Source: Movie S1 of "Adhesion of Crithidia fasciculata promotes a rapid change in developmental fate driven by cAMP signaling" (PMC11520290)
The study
Crithidia fasciculata is a single-celled, single-flagellum trypanosomatid that parasitises mosquitoes. It exists as a swimming form and as a form attached to a surface. The authors use a culture assay on plastic, live and fixed imaging, proteomics and drugs to study how cells pass from one form to the other.

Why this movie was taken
It is part of the basic description of attachment in culture. Strain Cf-C1, no drug treatment mentioned for this film. Swimming cells in BHI medium were put in a multiwell plate (non-treated plastic, neutral pH, 27°C) and left for 2 h before imaging. Single panel, greyscale transmitted light, no fluorescent marker; whole imaging frame (Movie S2 is a cropped enlargement). One image every 1.25 min; the printed clock (read as h:min:s) runs from 00:25:00 to 16:00:00 in the usable frames. Whether the clock counts from plating or from the start of imaging is not stated. Scale bar 50 µm (printed 'µM').

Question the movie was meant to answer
What happens to individual parasites that come into contact with the surface, in behaviour, shape, flagellum and number, and when?

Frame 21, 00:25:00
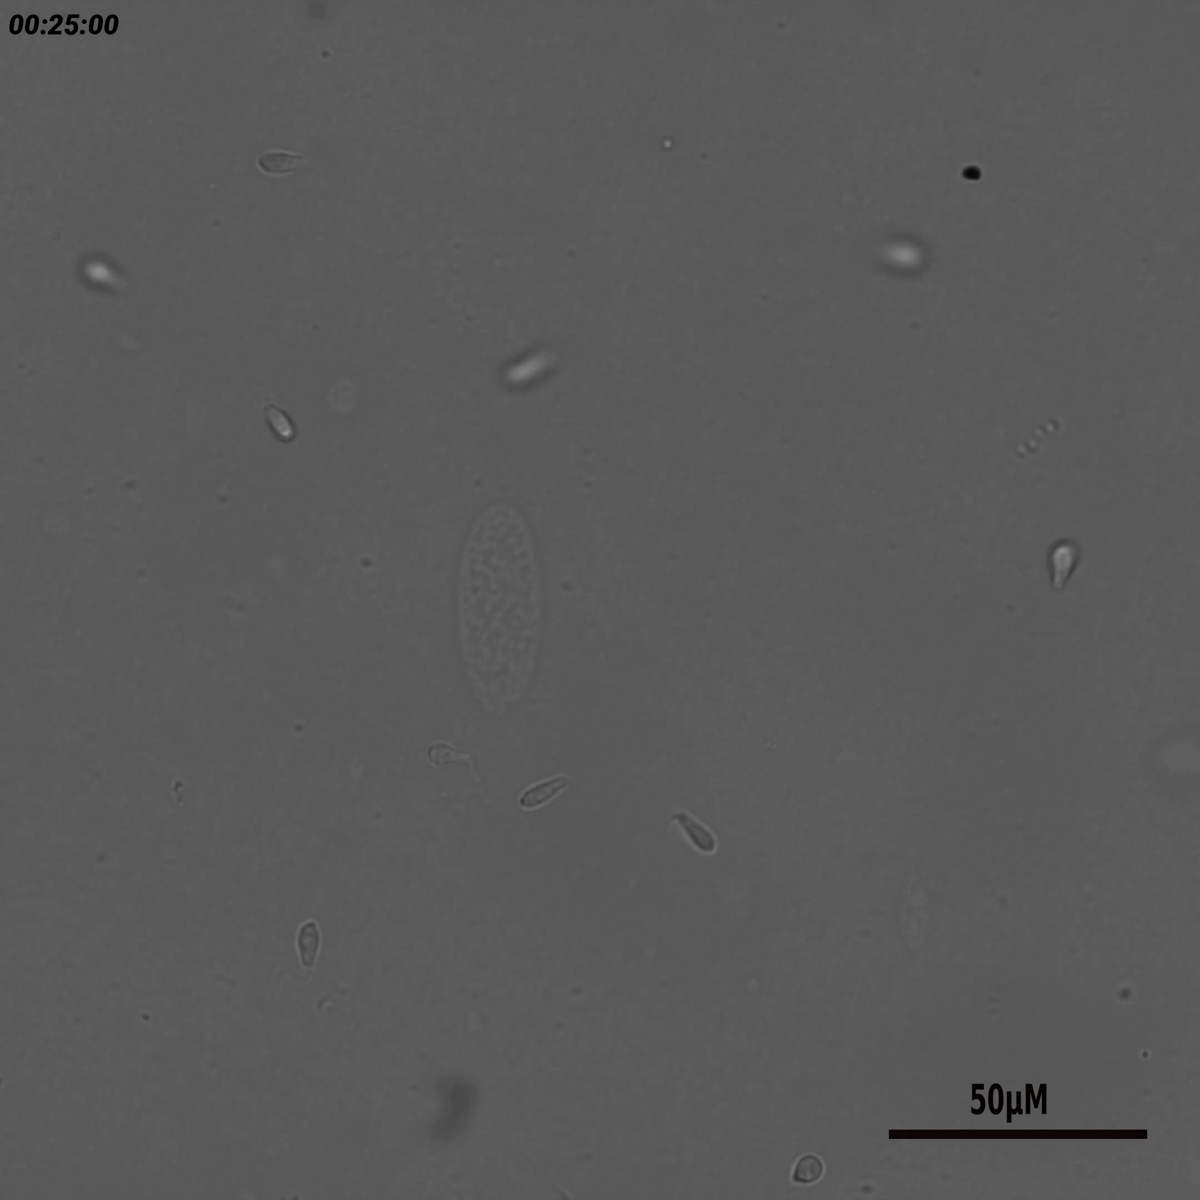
Crithidia fasciculata is a mosquito gut parasite with a single flagellum, which emerges from a pocket at the anterior end of a cell stiffened by microtubules beneath its membrane. In swimming cells the flagellum is long and beats to propel the body. From other work, cells that settle on gut lining or plastic keep a dramatically shortened flagellum that adheres through a hemidesmosome-like structure, and attached cells can divide to build clusters called rosettes (PMC6687205). The film asks whether a swimmer that touches plastic stays, how its flagellum and shape change, and whether it multiplies there.

At this point the surface is sparsely populated and there are no rosettes. Roughly eight separate parasites lie in or near the focal plane, most of them slender or pear-shaped and about 8–10 µm long. A few blurred bodies are probably swimmers above the plastic. One cell near the centre trails a thin flagellum from its narrowed end, as expected of a swimming form; in the others a flagellum that cannot be seen is not necessarily short. The rounder cell at the lower edge has been there since recording began, shifting only a few micrometres while its drawn-out end changes direction, so it is probably already attached.

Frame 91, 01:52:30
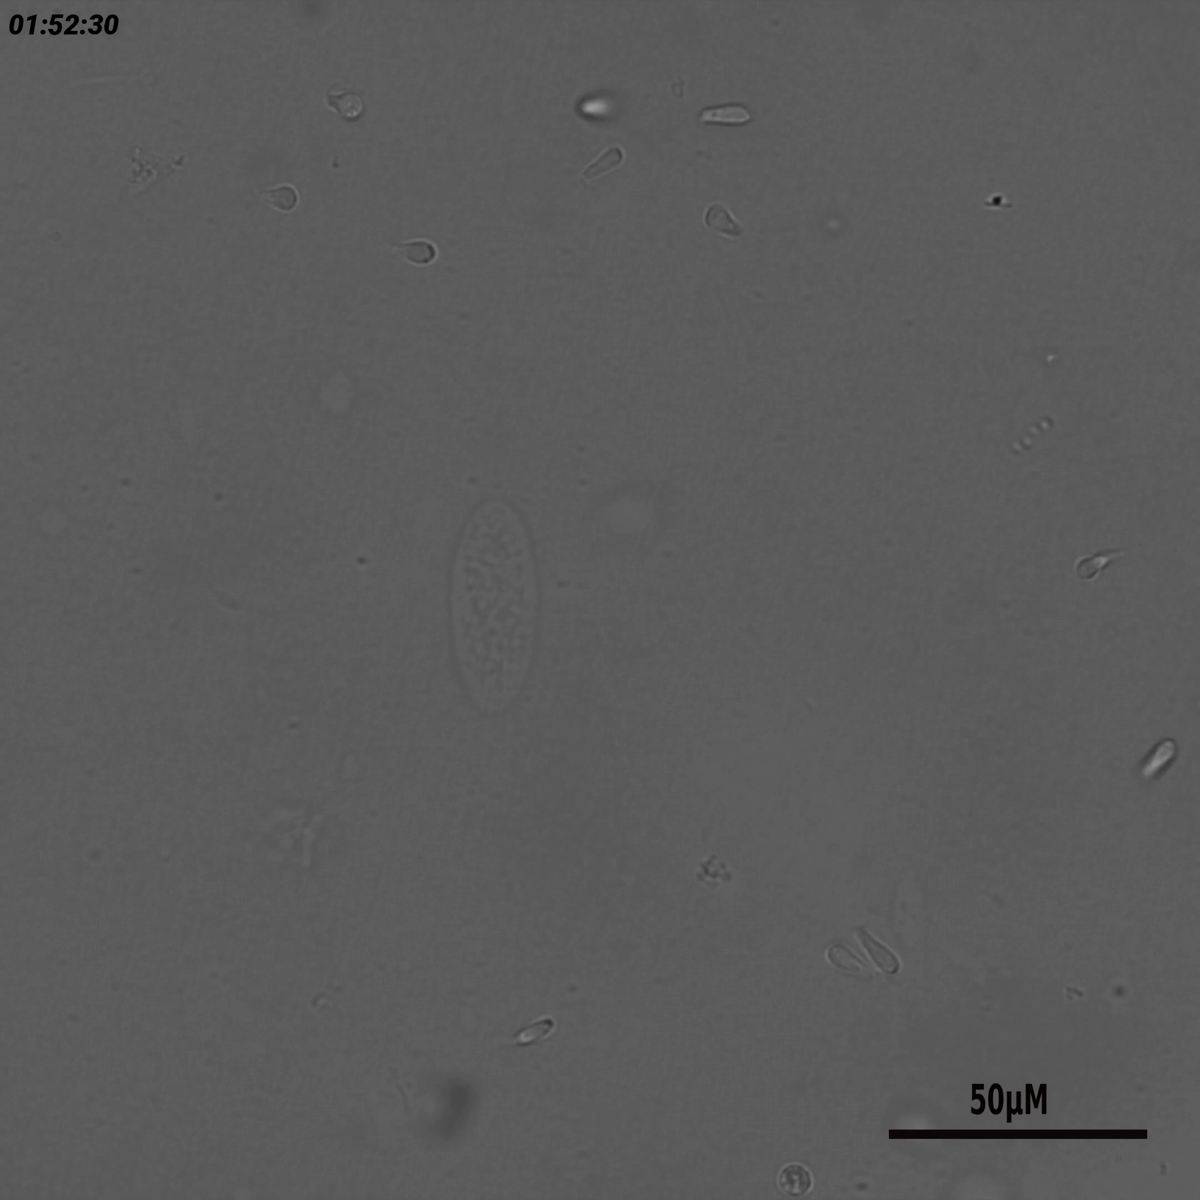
One parasite is already resident while the others only visit. The round cell at the lower edge has stayed for the whole 87 minutes within about 4 µm of its old place. It pivoted about its drawn-out end, then drew that end in, and over the last 20 minutes became spherical and grainy, which fits a cell preparing to divide. All the other early sites are now empty and about ten cells lie elsewhere, so most early contacts were reversible or were simply swimmers passing through the focal plane. The pear-shaped cell a few micrometres from an earlier site is a newcomer, because that site stood empty for long stretches in between.

Several cells are short and broad, with a narrow end drawn into a thin process, probably the flagellum. They may be beginning to adapt to the surface, but swimmers also vary in shape, and shortening cannot be judged without following one cell.

The small rise in number fits chance fluctuation among visitors. Two cells lie side by side with narrow ends pointing in opposite directions, so they may be chance neighbours; no division or rosette is evident.

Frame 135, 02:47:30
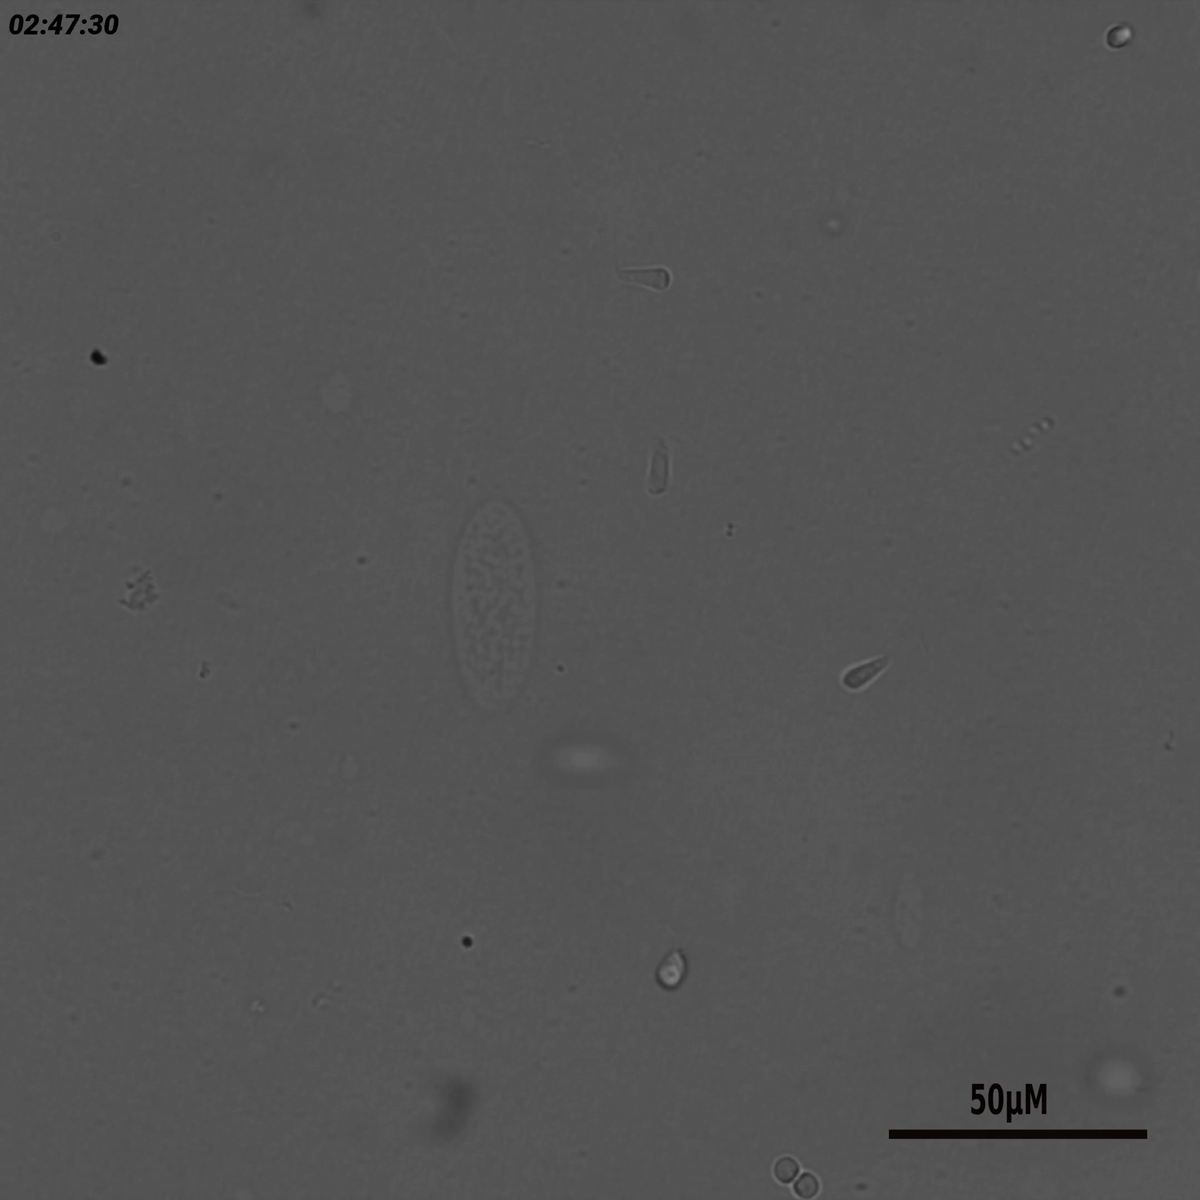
The resident parasite has divided on the plastic. The round, grainy cell at the lower edge gained a notch at about 02:17–02:20, the furrow deepened over the next ten minutes, and by 02:40 two smaller round cells touched at the same place, so cleavage took about 20 minutes. Their midpoint lies within about a micrometre of the parent's former centre. Each is about 5 µm across, against roughly 6.5 µm before, so together they hold about the volume of one parent cell. The daughters have stayed together and already turn about each other. Neither shows a flagellum, so adhesion through a shortened flagellum is possible but not shown here.

The other parasites are still turning over. The sites of the other ten or so cells are empty, including both members of the side-by-side pair, and about five cells lie at new positions, some still slender with a tapered end. The number in focus has therefore fallen, so the earlier rise was probably fluctuation among visiting swimmers rather than accumulation. Lasting attachment still looks rare.

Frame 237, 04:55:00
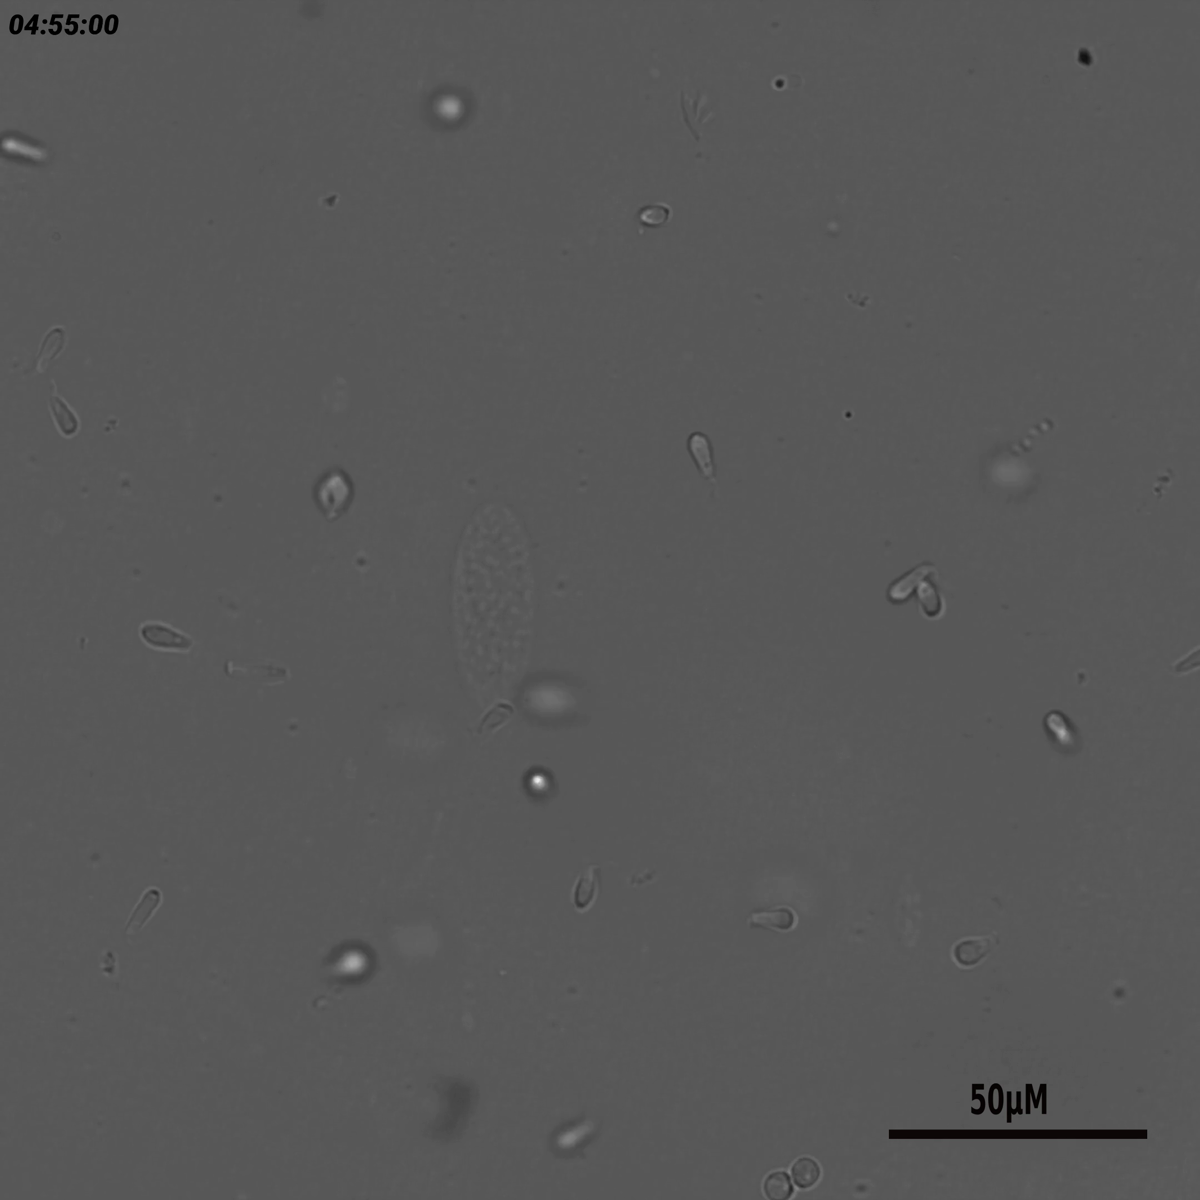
The pair at the lower edge is behaving like an attached family: both round cells have stayed for over two hours, their midpoint within one or two micrometres of its earlier place. Each has widened from about 5 to 5.5–6 µm, as expected of daughters growing after division. Their axis has swung back and forth through wide angles again and again, often within minutes, so any anchorage allows pivoting. Neither has divided again.

Elsewhere, many more parasites are at or near the plastic, about eighteen in focus against seven, with more blurred bodies above. All five earlier non-paired sites are empty, so these are new arrivals or movers. Growth of the swimming population probably contributes, but whether more cells are also being retained is untested. Several are pear-shaped with a narrowed flagellar end; at least one still trails a thin flagellum, so not all have shortened it.

Two cells touch in a V, their narrow ends converging. They came within the last 2.5 minutes and could be sisters or chance neighbours; only persistence will tell.

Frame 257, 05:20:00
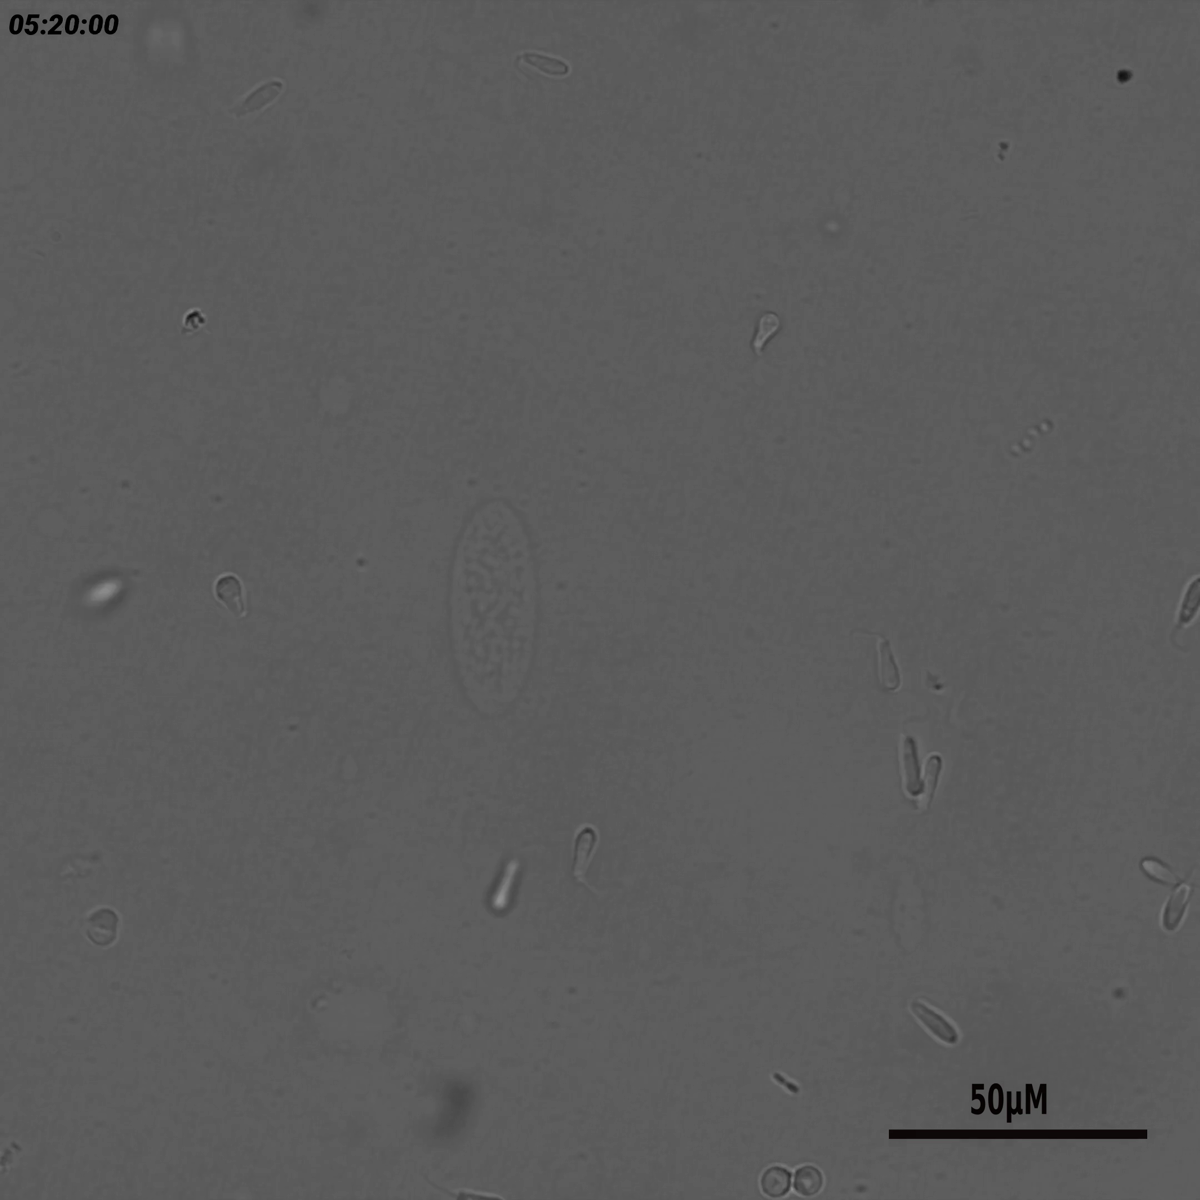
The film still shows only one secure foothold, the pair at the lower edge. Both round cells remain, with their midpoint within about a micrometre of its former place. They keep swinging about it, and neither has divided.

The V-shaped pair left its site within about 2.5 minutes, so that contact was not a fixed rosette founder. Two other touching pairs have appeared elsewhere, at least one joined at its narrow flagellar ends. These may be brief flagellar contacts or sisters not yet parted.

About sixteen parasites are in focus, against eighteen, so arrivals and departures are roughly balanced. A cell near the lower centre points its narrow end close to where an earlier cell's narrow end lay, but that area was empty at 05:10 and 05:12, so it is a newcomer rather than a tethered cell that has flipped; its thin flagellum still protrudes. A broad, round cell with an internal line has just arrived. The line could be a cleavage furrow in a dividing swimmer or a curled flagellum.

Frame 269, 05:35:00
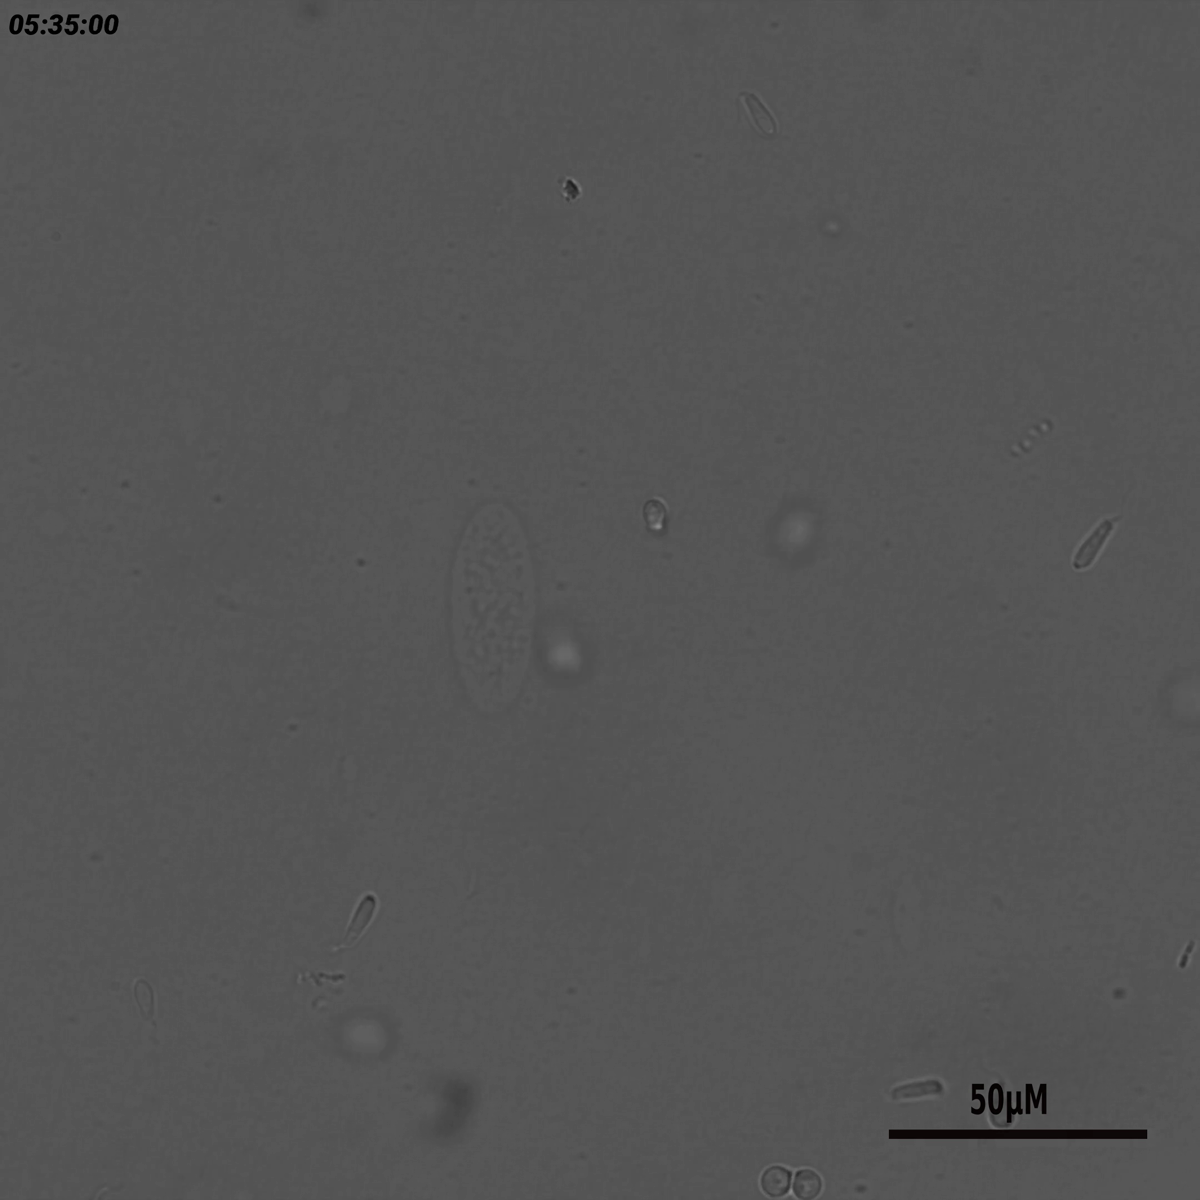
Contact with the plastic is still mostly brief: within 15 minutes every parasite in focus except the lower-edge pair has left its site. That sets an upper limit on most of these visits, and it fits swimmers touching the surface, or just crossing the focal plane, without building a lasting flagellar junction. About nine cells are now in focus against sixteen, so the earlier rise was not accumulation.

The newcomer near the lower centre was gone within a few minutes, so a narrow end pointed at the surface is no proof of anchoring. Both other touching pairs have also gone. The broad cell with the internal line left within 2.5 minutes, so it was not attached and its possible furrow cannot be followed. A rounded outline alone therefore does not show commitment to the surface.

The resident pair keeps its place and neither cell has divided. Among the new arrivals, one near the centre is short and compact, while others are slender, at least two with a thin flagellum still protruding from the narrowed end; none has yet shown that it will stay.

